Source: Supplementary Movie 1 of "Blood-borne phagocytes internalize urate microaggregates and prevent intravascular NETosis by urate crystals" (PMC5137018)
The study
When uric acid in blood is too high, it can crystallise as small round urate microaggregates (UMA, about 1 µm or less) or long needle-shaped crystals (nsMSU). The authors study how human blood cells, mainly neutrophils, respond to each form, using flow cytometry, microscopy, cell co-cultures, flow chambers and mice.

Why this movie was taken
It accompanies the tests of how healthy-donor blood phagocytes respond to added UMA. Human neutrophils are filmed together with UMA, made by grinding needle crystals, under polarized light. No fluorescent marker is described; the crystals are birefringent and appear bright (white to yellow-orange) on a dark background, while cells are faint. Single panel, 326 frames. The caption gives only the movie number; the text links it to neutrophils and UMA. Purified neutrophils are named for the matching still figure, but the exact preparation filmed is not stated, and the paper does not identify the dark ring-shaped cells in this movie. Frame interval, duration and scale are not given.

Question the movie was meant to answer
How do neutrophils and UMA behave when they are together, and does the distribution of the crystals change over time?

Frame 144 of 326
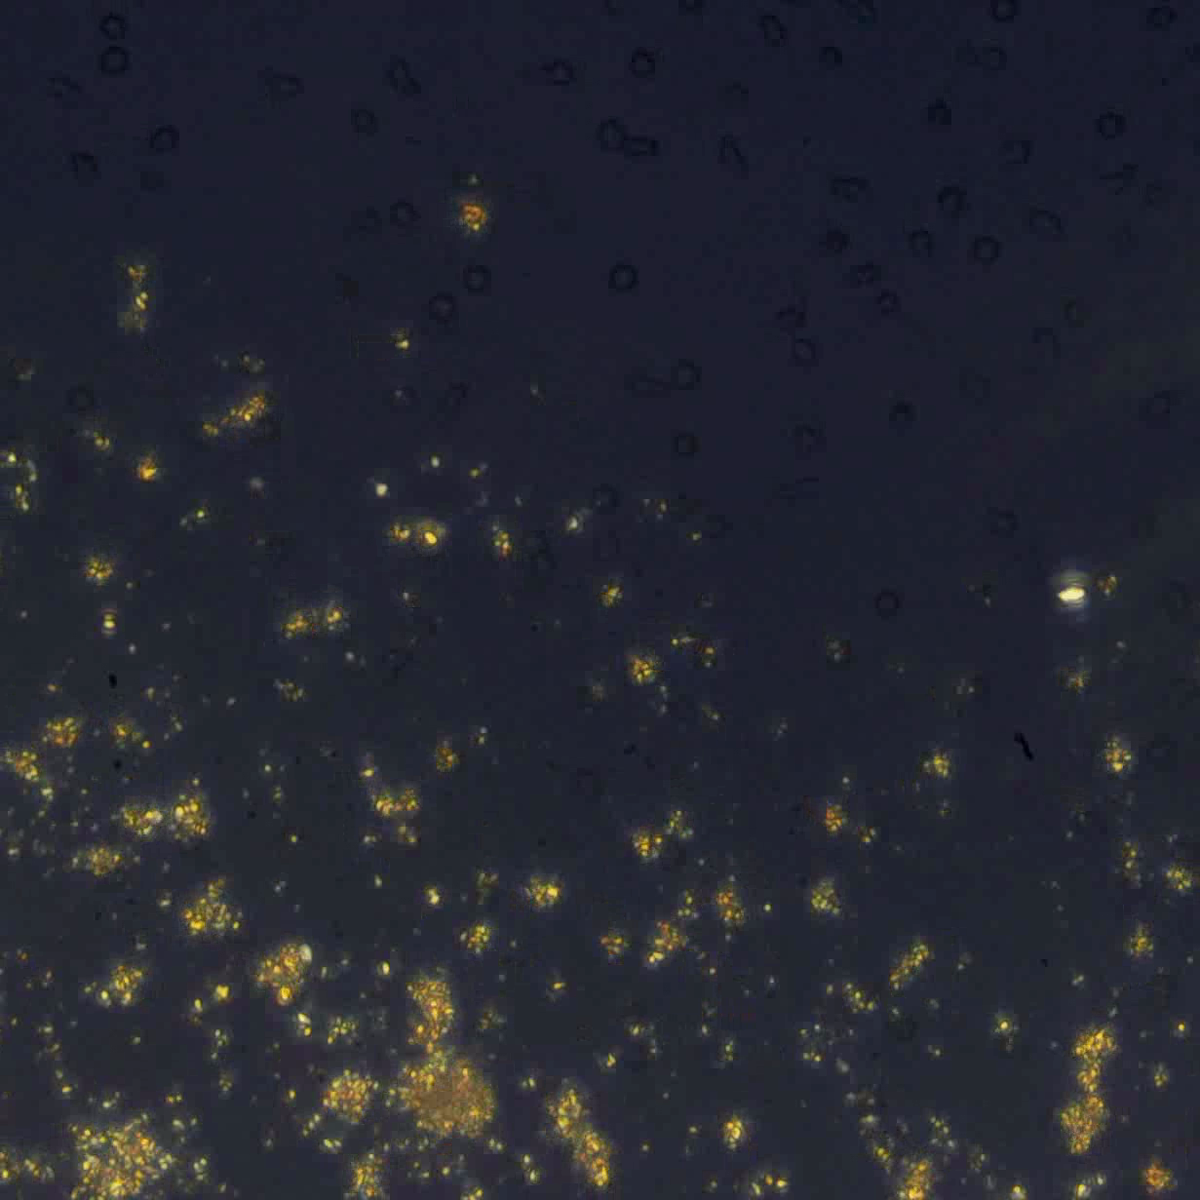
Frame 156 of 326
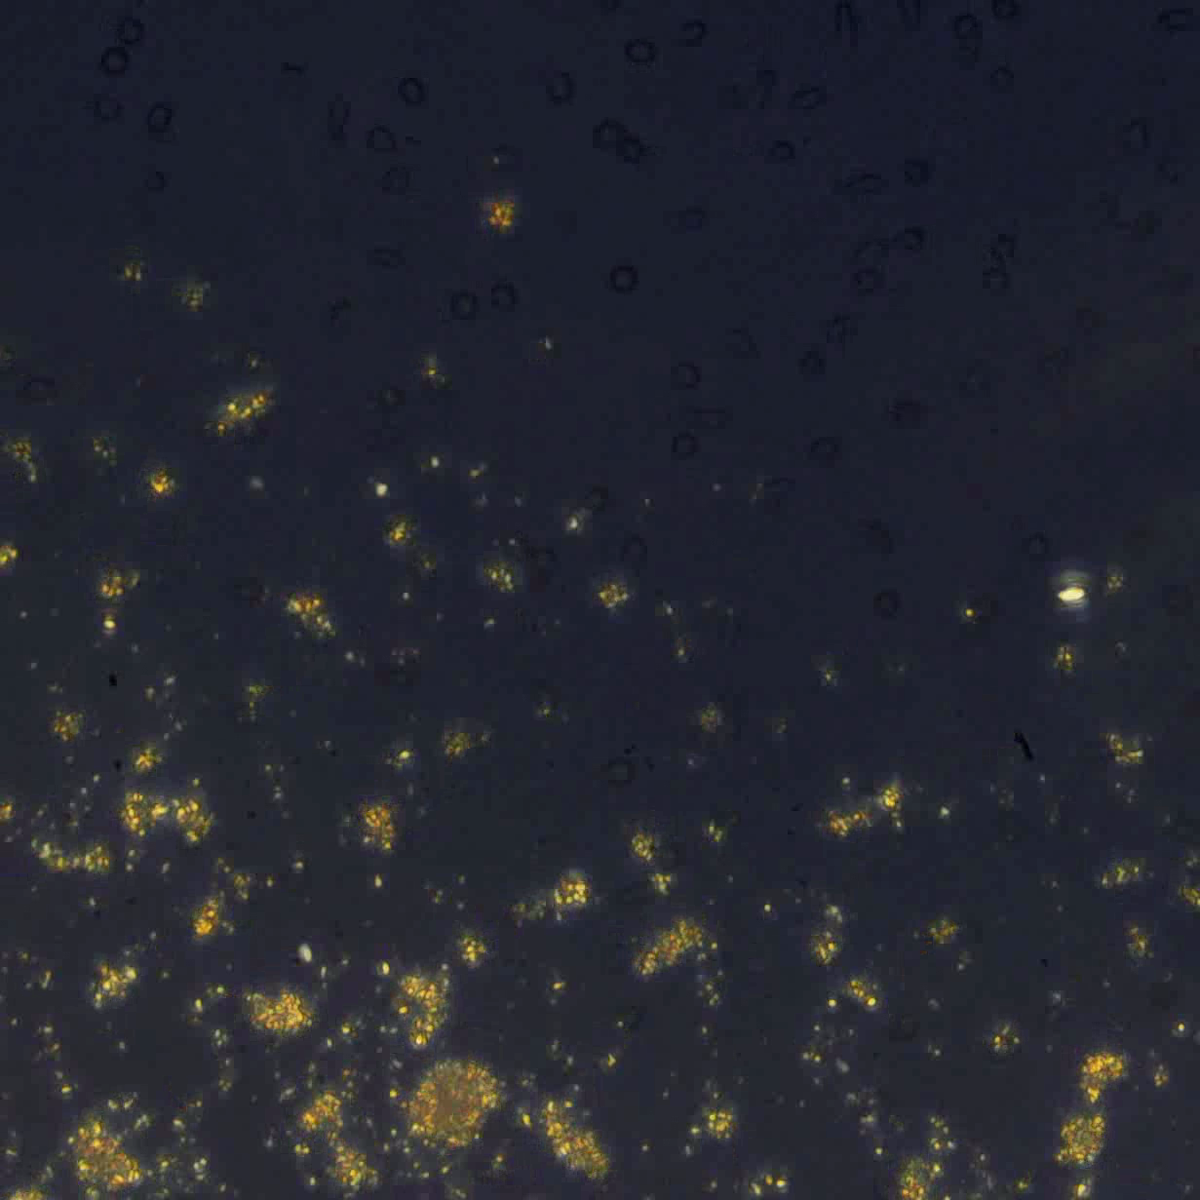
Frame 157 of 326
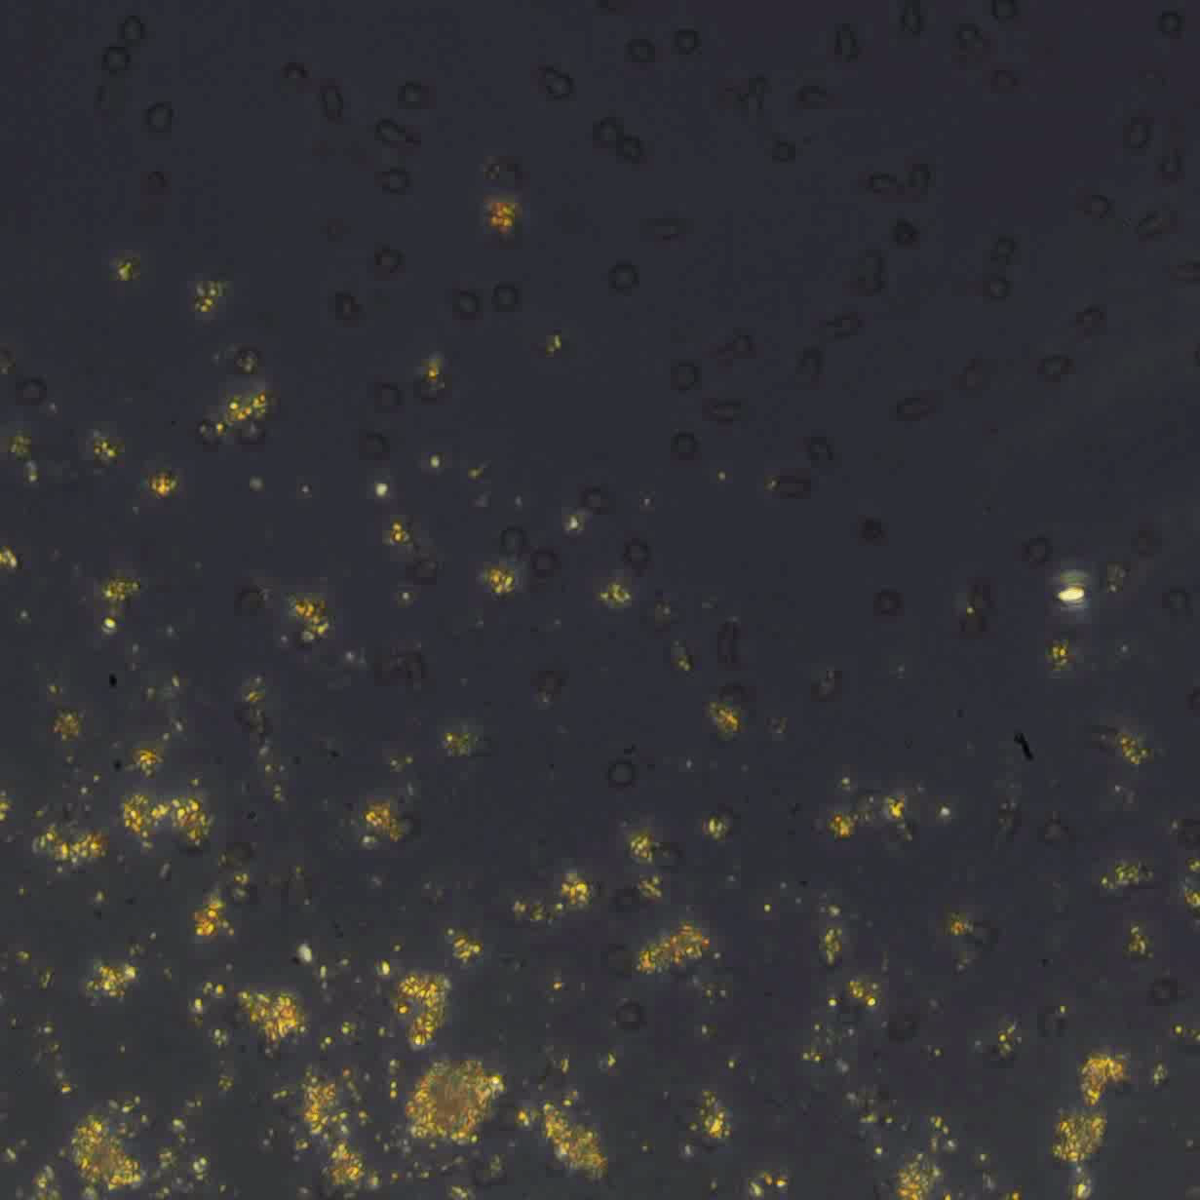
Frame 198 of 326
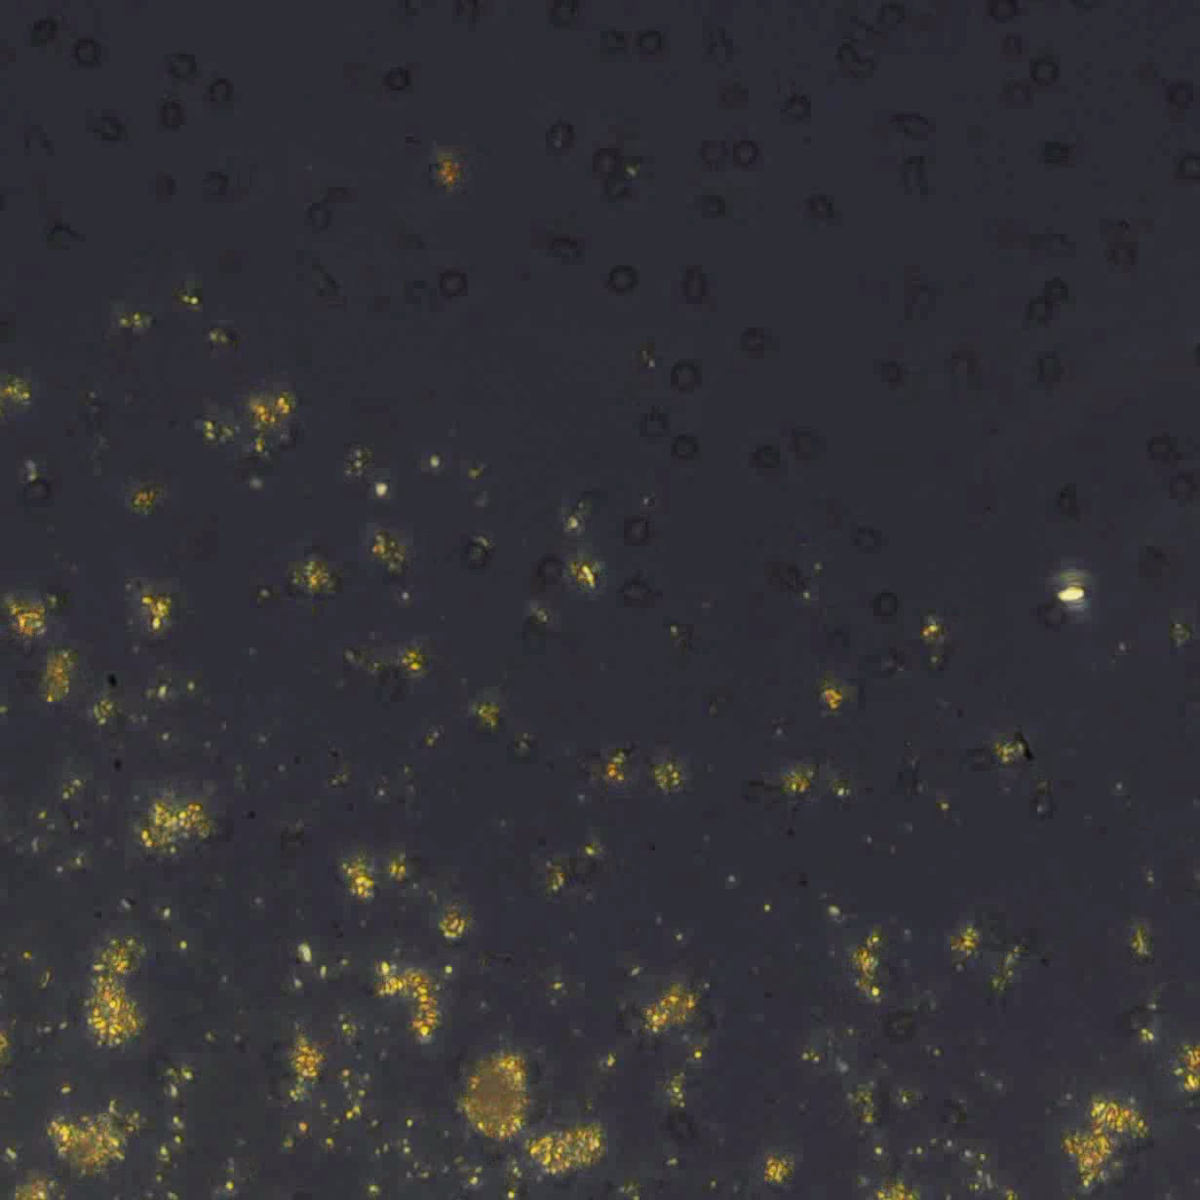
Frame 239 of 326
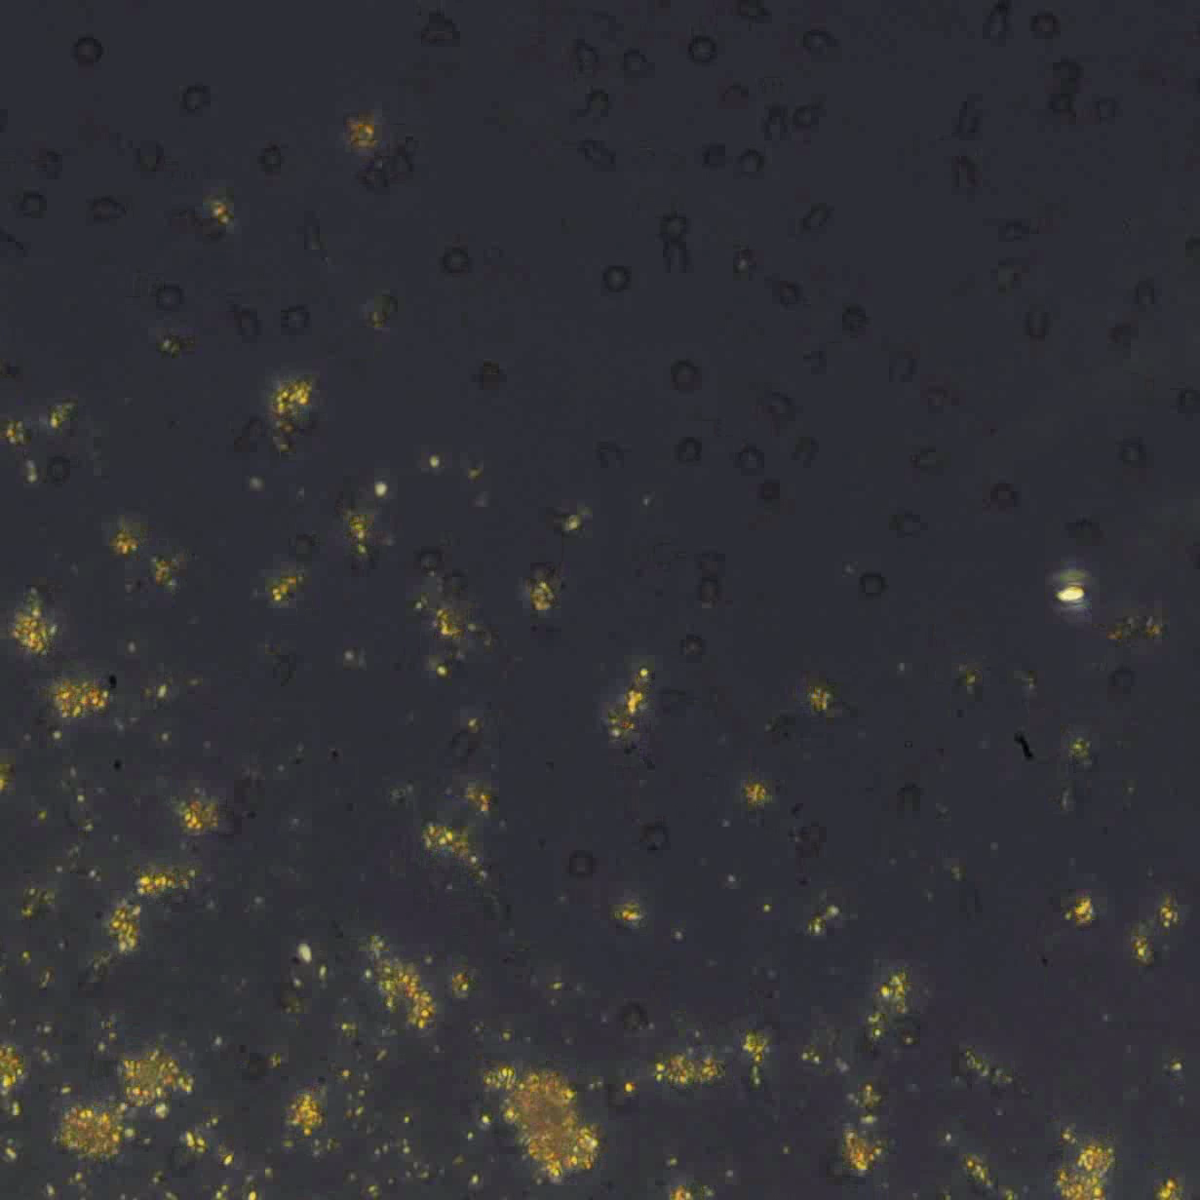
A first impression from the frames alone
One urate load stays anchored while its neighbours crawl and its partner lobe leaves. In the sampled close-ups, a roughly cell-sized cluster keeps almost the same place from about frame 140 to 316. Over the same span the lobe joined to it is drawn in, regroups and separates (205-233), and other loads travel several ring-cell diameters. It lengthens and tilts at 321-326. The notes treat all loads as crawlers and reserve immobility for single grains. Inference: this may be an arrested, strongly spread or dying phagocyte (including one that has released DNA), a monocyte-like cell, or grains stuck to the glass. It could act as a fixed collecting and hand-over point. Its grains keep rearranging, which favours a living or visited site over a stuck clump.

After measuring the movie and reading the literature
One urate-laden clump barely moves
In one movie, a single cell-sized clump of urate grains stays within about one red-cell width for more than half the recording while a neighbouring clump touches it and leaves, but at least one smaller clump is just as still, so this looks like the slow end of ordinary movement rather than a special cell.

The cause of the stillness cannot be tested here: the film has no cell label, viability dye or DNA dye, and the only other movie has no cells. What can be said concerns one cluster in one movie.

Most urate loads wander. This one, left of centre, matches every landmark of the first reader's note: right half of a pair until about frame 177, pressed against its partner until about 209, alone from 214, tilted at the end. Between frames 146 and 326 it shifts about 19 px, less than one ring cell. Over 40 frames it moves 4.6 px where the median track moves 33; over 80 frames, 9 px against 47 (n=14). The steadiest fixed grains drift 1-2 px, and its place is never empty from 140 to 326. Its track is automatic only from 214; before that it is followed through contact by eye.

It is not unique. A smaller load near (1139,939) is just as still, and a cell-sized cluster at (412,994) is intermediate. The large aggregate also keeps its site, but only by being big: it moves 46 px in 80 frames. This is the slow end of a range.

Is it a cell? Its grain pattern keeps 0.71 correlation over ten frames, against 0.95 for one fixed group of grains and 0.99 for isolated ones. The 17 other loads measured fall to 0.48-0.68, near the 0.52 floor. So its grains do shift, but least of all the loads, and the fixed control is thin. A phagocyte stuck to the surface is the simplest reading (about 55%). A dying cell jostled by neighbours (about 22%), a bare clump (about 10%) or another cell type (about 10%) remain.

A collecting role is not supported in the one contact seen: yellow signal was 65.8k before and 59-60k after, then varied between 49k and 67k. The partner rose from 50.9k to 71-84k, as a hand-over would predict, but the comparison spans the colour switch at frame 157 and the partner meets other grains. Transfer is untested.

The source passages and the figures opened (1, 2, 4, 6, 8) do not report arrest. The text says that UMA-loaded neutrophils stay viable and that UMA-stimulated leukocytes adhere more to endothelium, which makes a stuck laden cell unsurprising. The nearest paper opened links fungal uptake to slower neutrophils and to pausing before transfer. What is left as new is one unlabelled urate example.

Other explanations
1) Dead or NET-releasing phagocyte on the glass, jostled by passing cells: for, slowest internal change of 18 loads measured; against, shape change and re-elongation at 316-326, low extracellular DNA with UMA in the paper. About 22%.
2) Grain clump stuck to glass without a cell: against, loss of pattern compared with fixed grains (weak control). About 10%.
3) Monocyte or other spread cell: no label; about 10%.
4) Different clusters passing through one place: contradicted at 214-326 by an unbroken track; at 140-213 only by eye. About 3%.
5) Collecting or hand-over role (can overlap with any above): collecting is not supported in n=1 contact, signal 65.8k before and 59-60k after. Partner read 50.9k before and 71-84k after, the direction a hand-over would give, but this spans the frame-157 colour switch and the partner meets other grains. Untested.

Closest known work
Nearest opened: PMC6746390 (passages): in zebrafish, neutrophils and macrophages slow after taking up fungal conidia, and neutrophils slow before handing spores to macrophages. Same: laden phagocytes slow and touch. Different: fungus, in vivo, labelled cells, transfer shown. Left as new: only one unlabelled example of a place-bound urate load in vitro, with no transfer shown.
PMC5137018 (source, passages): same cells and crystals; uptake, viability and raised adhesion to endothelium, no single-cell arrest.
PMC3517988 (passages): DNA nets immobilise urate crystals; no tracked laden cell in the passages read.
PMC3432456 (passages): urate-induced DNA release; no motility result in the passages read.
PMC8298094 (abstract only): pioneer neutrophils release chromatin at the centre of swarms; no swarm builds up here.

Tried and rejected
Grey-contrast segmentation failed after about frame 198; replaced by a yellow-minus-blue mask. Hand-picked fixed-grain centroids in a check were misplaced; replaced by automatically found grains. Cluster (412,994) was first taken as the target; it fits the described partner events less well. Patch matching on that cluster lost its match within 10-40 frames. Drift, repeated frames (none identical) and the frame-157 colour switch do not explain the stillness. The collecting idea was tested by integrated signal and not supported. My earlier wording that three other loads stay equally put was too wide: by displacement it is one, plus one intermediate. Not run: tracking of the lobe through contact by grain pattern, a null model for site occupancy, and pattern correlation for the (1138,938) load.

